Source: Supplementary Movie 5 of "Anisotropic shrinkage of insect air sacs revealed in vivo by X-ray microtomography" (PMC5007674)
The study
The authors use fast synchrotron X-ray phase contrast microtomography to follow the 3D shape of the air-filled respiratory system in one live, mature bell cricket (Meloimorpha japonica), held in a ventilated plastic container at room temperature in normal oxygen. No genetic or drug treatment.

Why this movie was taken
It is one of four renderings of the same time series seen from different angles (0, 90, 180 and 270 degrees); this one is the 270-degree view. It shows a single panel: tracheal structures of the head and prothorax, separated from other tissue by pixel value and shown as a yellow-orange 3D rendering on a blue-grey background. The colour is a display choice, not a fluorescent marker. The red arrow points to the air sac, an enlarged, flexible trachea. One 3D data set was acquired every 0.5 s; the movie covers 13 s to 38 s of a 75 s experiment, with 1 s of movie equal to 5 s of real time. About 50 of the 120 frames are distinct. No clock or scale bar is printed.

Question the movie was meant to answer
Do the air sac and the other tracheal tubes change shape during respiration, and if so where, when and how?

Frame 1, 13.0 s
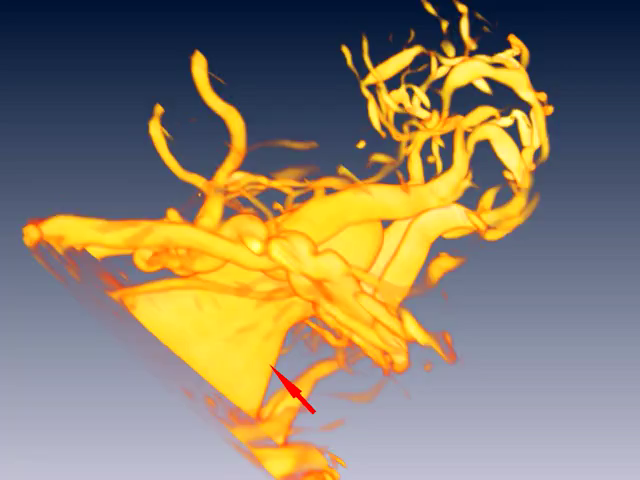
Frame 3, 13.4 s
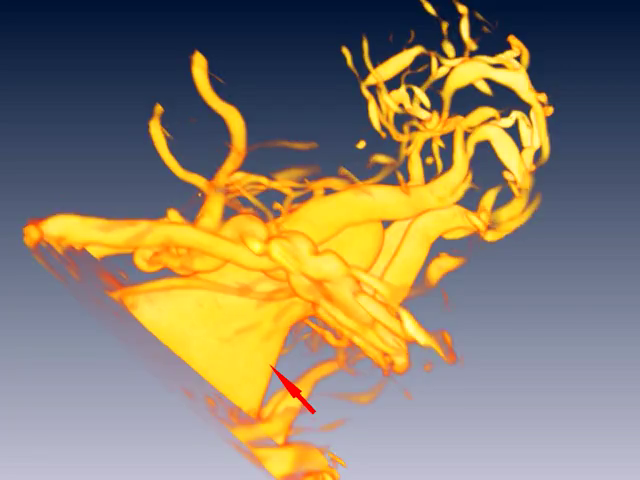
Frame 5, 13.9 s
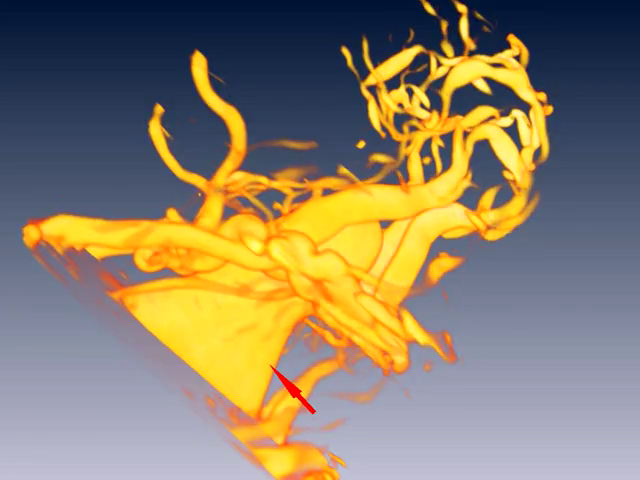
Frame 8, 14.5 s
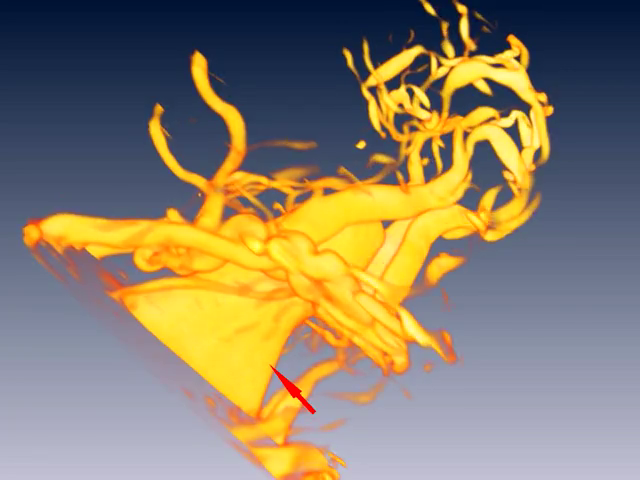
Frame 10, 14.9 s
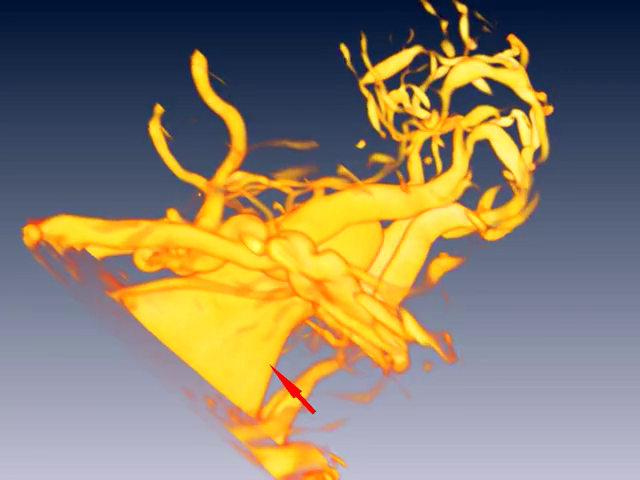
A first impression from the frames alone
One air sac carries two recurring movements whose timing drifts apart. Frames: corner withdrawals begin at about 15.6, 24.1 and 33.5 s, while outward pulses of the free edge appear at about 13.9, 25.2 and 36.1 s. The pulse comes about 1.7 s before the withdrawal, then about 1.1 s after it, then about 2.6 s after it. The pulse therefore slides steadily through the corner's cycle. Inference: the soft wall is probably driven by two partly independent sources, such as a local thoracic or neck muscle plus a more distant pressure pump. Limit: there are only three events of each kind, and the corner interval itself lengthens from about 8.5 to 9.4 s, so one irregular or weakly coupled rhythm is still possible.

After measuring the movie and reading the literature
Two unsynchronised squeezes act on one cricket air sac
In one live cricket, a slow in-and-out movement of the air sac's waist and a sharper squeeze (7 in 75 s) repeat without a fixed timing between them, as the unequal periods in the source paper's own plots already imply.

Three limits come first. This is one restrained animal in one 75 s recording; no muscle, gut, heart or pressure signal was recorded; and weak coupling cannot be tested with seven events.

The soft air sac in the front of this cricket makes two movements. In the assigned movie the corner withdraws slowly three times, starting near 15.5-16, 24.5 and 33.5 s. The free edge moves out by about one pixel near 14, 25 and 36 s, 3-5 SD above its quiet level. The opposite view shows the same in 3 of 3, but from the same data.

Three events are few, so I measured the whole record. The waist near slice 110 oscillates every 7.8-10.1 s. Slice 180 is squeezed seven times, near 3.5, 14, 25, 36, 47, 61 and 74 s, each dip at least 2.45% against 0.12% noise. Slice 290 shows it clearly in 5 of 7. The seven squeezes fall between 0.01 and 0.98 of the slow cycle, so no fixed 1:1 phase was kept. The slide is not uniform: five of six steps are 0.25-0.39 cycle and one is 0.52. A loosely locked ratio remains possible, because cumulative phase fits a straight line within 0.11 cycle.

Movie 6 ties the reader's edge pulse to this squeeze. The right lower skirt moves out at 7 of 7 squeezes while the upper silhouette moves in (the inward part was judged by eye, and no null windows were scored). The left skirt is inconsistent, with three pulses negative near its base. Air pushed back inside the sac is tempting, but whole-sac volume also dips at two pulses and the paper's map shows little area change below slice 80. A change of shape is equally possible.

Two partly independent drivers are therefore an inference. A local muscle, a gut wave or a circulatory pulse would each fit as the second one. Two of seven squeezes coincide with the fastest waist expansions, which hints at coupling. Published work shows that insects can hold regional pressure differences and that cricket rhythms can couple and uncouple.

The source paper already holds the core. Fig. 3b gives periods of 8.5, 11.8 and 22.5 s by level, Fig. 2b gives trachea 1 a period of 11.5 s, and the captions describe a sinusoidal lower and a pulsating upper part. Unequal periods imply the drift. What is left is the phase test and the right-skirt bulge, both small. Repeating the scan in several crickets with recordings from neck, prothorax and abdomen would test the drivers.

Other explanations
1. One irregular rhythm seen at two places. For: one recording, few events. Against: 8 slow downward crossings to 7 pulses, different waveforms, phases spread round the cycle. Likelihood 0.1.
2. Weak or ratio coupling of two rhythms. For: 5 of 6 steps are 0.25-0.39 cycle; straight-line fit within 0.11 cycle. Against: one 0.52 step; best simple harmonic R 0.39 of 1. Likelihood 0.35, not excluded. It overlaps with partly independent drivers.
3. Foregut or swallowing wave as the second driver. For: brief; inward movement appears to run headwards on the right in Movie 6 (by eye); tissue beside the sac changes at pulses in slices 180 and 290. Against: no gut contraction was identified. Likelihood 0.25.
4. Circulatory pulse as the second driver: no evidence either way. Likelihood 0.15.
5. Body movement or reconstruction artefact. For: a two-sample flicker exists (probably alternate half-rotations; inference); head tracheae and the left tube change between 24.5 and 25 s, and tubes beside the sac look displaced at about 25 s in Movies 8 and 9. Against: five large patches shift 0.08 px or less at three pulse frames (no positive control, local motion would be averaged out); different parts deform in opposite directions. Likelihood 0.05.

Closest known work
Nearest: PMC5007674 (opened), the same recording. Same: different rhythms at different levels, with periods. Left over: the phase of 7 pulses in the slow cycle, and the right-skirt bulge in 7 of 7.
PMC6465363 (opened, passages): beetle; abdominal pressure pulses can be absent from the thorax. Supports regional pressure differences; not one sac, no phase test.
PMC6863954 (opened, passages): cricket singing and ventilation generators couple and sometimes desynchronise. Motor output, not air sac shape; ventilation there is about 1 Hz at rest, far faster than here.
PMC11418177 (opened, passages): hawkmoth flight muscle drives air sacs; different mechanism and time scale.
PMC3061581: search abstract only, not opened.

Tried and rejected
- Fixed 1:1 phase: rejected descriptively, since 7 pulses span 0.01-0.98 of the cycle. Weak or ratio coupling could not be tested.
- Pulses resetting the slow cycle: pulse phase 0.60 went with a 7.8 s cycle and 0.51 with 10.1 s; no consistent effect, only two such cases.
- Whole-animal shift: not supported by patch registration, which had no positive control.
- Regular alternation of strong and weak pulses at slice 290: dips are large at 3, 25 and 47.5 s but 3.8% at 61 s; the paper's 22.5 s period already covers it.
- Direction of the corner's lag: it follows slice 110 by 2.5 s (r = 0.89), but antiphase fits almost as well (r = -0.86); no claim.
- Edge pulses as a separate local movement: dropped, because they coincide with the upper squeeze.
- A check ran out of memory; a check repeated it.

